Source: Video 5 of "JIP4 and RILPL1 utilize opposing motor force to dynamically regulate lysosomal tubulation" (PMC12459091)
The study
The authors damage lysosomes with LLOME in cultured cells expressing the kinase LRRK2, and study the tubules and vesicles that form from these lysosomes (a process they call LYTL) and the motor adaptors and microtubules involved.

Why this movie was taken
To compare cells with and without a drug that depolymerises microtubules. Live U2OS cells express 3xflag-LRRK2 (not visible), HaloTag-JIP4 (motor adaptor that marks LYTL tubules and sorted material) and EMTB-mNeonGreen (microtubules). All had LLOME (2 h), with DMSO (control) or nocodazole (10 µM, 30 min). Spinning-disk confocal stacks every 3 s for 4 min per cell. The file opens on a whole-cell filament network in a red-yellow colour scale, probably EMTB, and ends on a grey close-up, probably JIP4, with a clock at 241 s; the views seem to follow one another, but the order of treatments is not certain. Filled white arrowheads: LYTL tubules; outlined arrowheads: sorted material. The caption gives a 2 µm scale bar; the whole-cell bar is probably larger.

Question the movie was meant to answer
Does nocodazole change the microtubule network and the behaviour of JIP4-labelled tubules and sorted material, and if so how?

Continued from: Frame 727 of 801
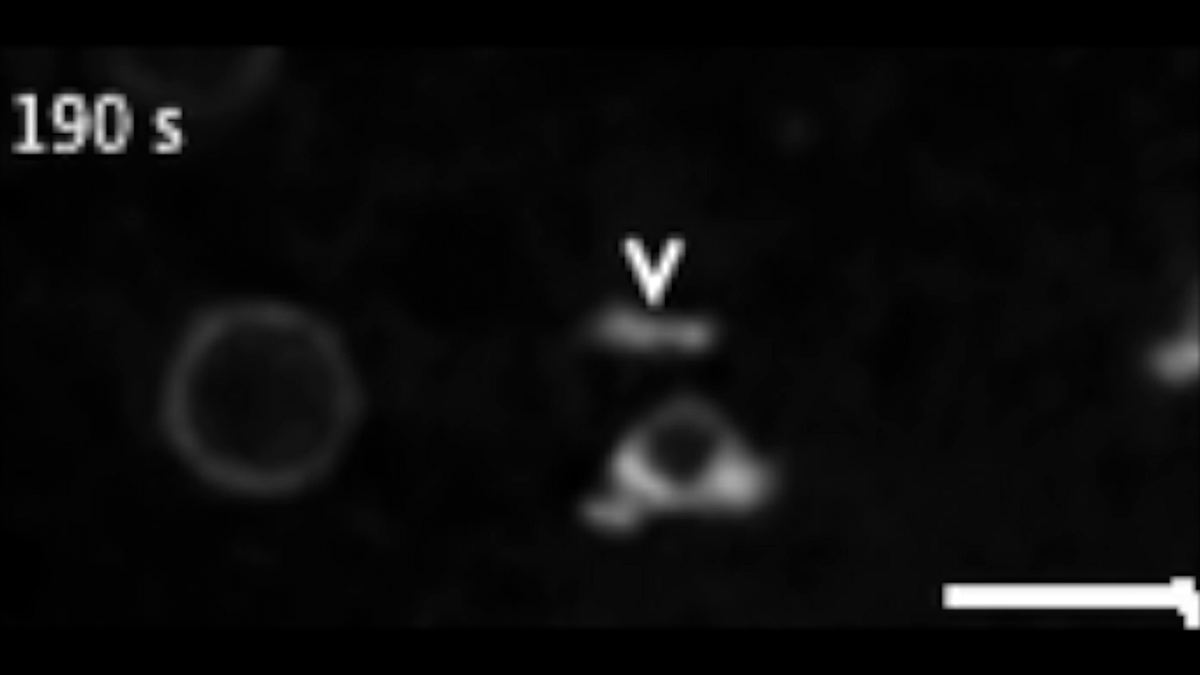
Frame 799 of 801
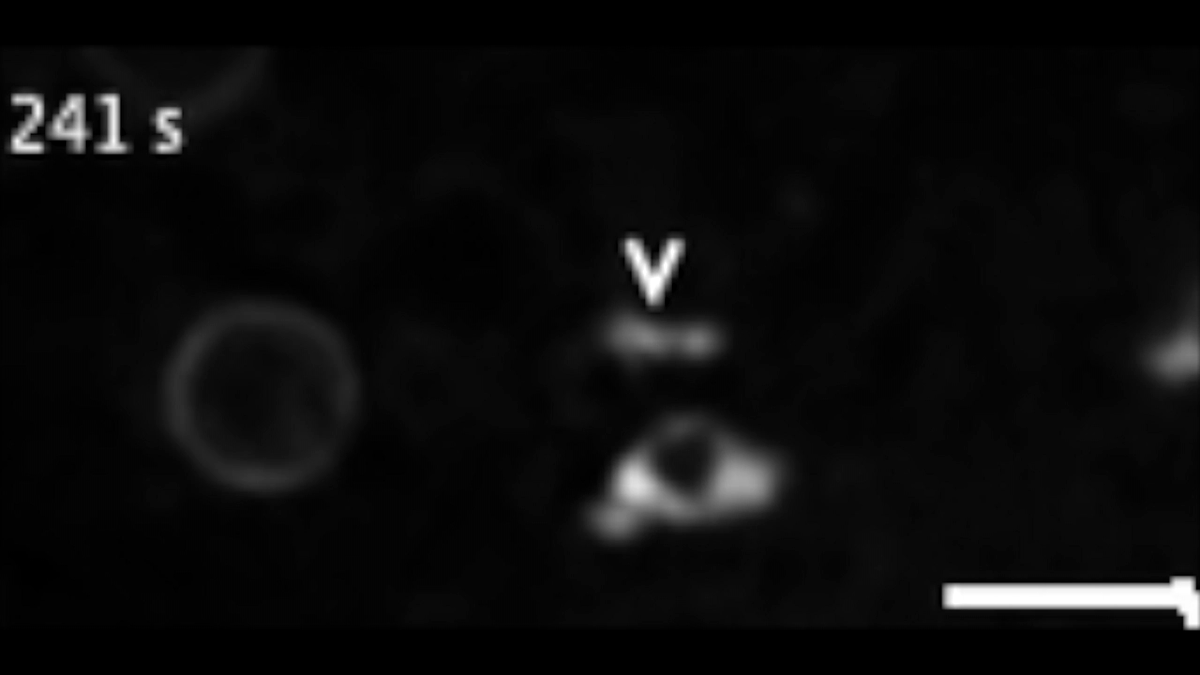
The treated cell still holds JIP4 on its damaged lysosome but draws out no tubule, even by the end of the four minutes. The pole that had faded regains JIP4 from about 199 s and is again the brighter one at 241 s, which argues against bleaching as the main cause of the earlier fade. JIP4 probably exchanges or shifts between two lasting rim domains, although small rotations or focus changes could contribute. The small spot beside that pole neither grows nor leaves.

The released carrier moves only about 0.1 µm, much like the lysosome below it, so shared drift explains most of this. Its two JIP4-rich ends come and go in clarity without a clear cut.

In the control, carriers advanced at 0.1–0.4 µm/s, stretched and turned, and the parent lysosome itself travelled about 2 µm; here the marked carrier and both main lysosomes barely travel, and only the compact spot made one short run. This supports microtubules being needed for motor-driven extension and transport but not for keeping JIP4 on membranes. One region per treatment cannot show whether tubule initiation is blocked, or when this carrier formed.

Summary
LLOME damages lysosomes. In earlier work, LRRK2 then phosphorylated Rabs that recruit JIP4 (PMC10848721), which can link membrane to microtubule motors (PMC6831827). In the labelled DMSO control, whose microtubule mesh is dense, a JIP4-positive tubule was already extended from a lysosome at 24 s and lengthened at about 0.1 µm/s. By 45 s a gap near its base marked probable scission, and the lysosome remained as a closed vesicle. The released strand thinned near its middle at 48 s and had divided by 54 s. Its carriers advanced at up to about 0.4 µm/s in bursts, stalled, turned, stretched and bent until at least 123 s, as expected if motors pull along crossing tracks. The parent lysosome itself drifted about 2 µm toward the carriers by 96 s, then stopped.

In the nocodazole-treated cell, only a few long, curved microtubules survived. A damaged lysosome held JIP4 at opposite poles from 1 to 241 s, with its brightness falling and recovering, yet no long tubule grew. A nearby rod of sorted material, already present at the start, flexed and became beaded, but moved only about 0.1–0.3 µm per minute. One compact JIP4 spot, near a possible remnant of microtubules, ran about 0.7 µm in little over 20 s and then lingered.

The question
Yes, though the movie answers only partly. The microtubule difference is clear: a dense network in the control (frames 109–125) against sparse filaments and diffuse EMTB after nocodazole (409–455). Control JIP4 membranes extend, separate and travel (155–359), while the treated carrier and lysosomes stay nearly in place without a new tubule (457–799). JIP4 remains on lysosomes and sorted material in both. In the study's companion movies of cells without nocodazole, JIP4 tubules and carriers often lie along labelled filaments, which fits. This supports microtubules being needed for transport and probably for extension. It does not establish how often tubules form or break, because each treatment is shown in one small region of one cell. The treated carrier may also have formed before the tracks were lost, depolymerisation itself was not filmed, and some motion remained.

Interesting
1. The treated carrier stayed rod-shaped, about 0.9–1.1 µm long, for four minutes with few tracks nearby. A protein scaffold, rather than motor tension, may hold its shape; a short surviving microtubule could also do so. Moderately sure of the persistence, unsure of the cause. Image JIP4, tubulin and membrane together, then acutely remove candidate scaffolds.

2. JIP4 gathered at two lysosomal poles after nocodazole (457–799), and at a corner in the control (305–359). Tubule sites may be specified before motors pull. Fairly sure of the polarity, unsure of its meaning, since adjoining vesicles could contribute. Image phosphorylated Rabs, photobleach JIP4 at the poles, and wash out nocodazole to see whether tubules emerge there.

3. In the control, the strongly coated lysosome drifted about 2 µm at roughly 0.03 µm/s while its weakly coated neighbour moved about 0.4 µm or less. JIP4 may engage motors on the whole lysosome as well as on its tubules. Confident of the difference in this pair, unsure that JIP4 causes it. Track many lysosomes, relating speed to JIP4 level, with and without JIP4 and microtubules.

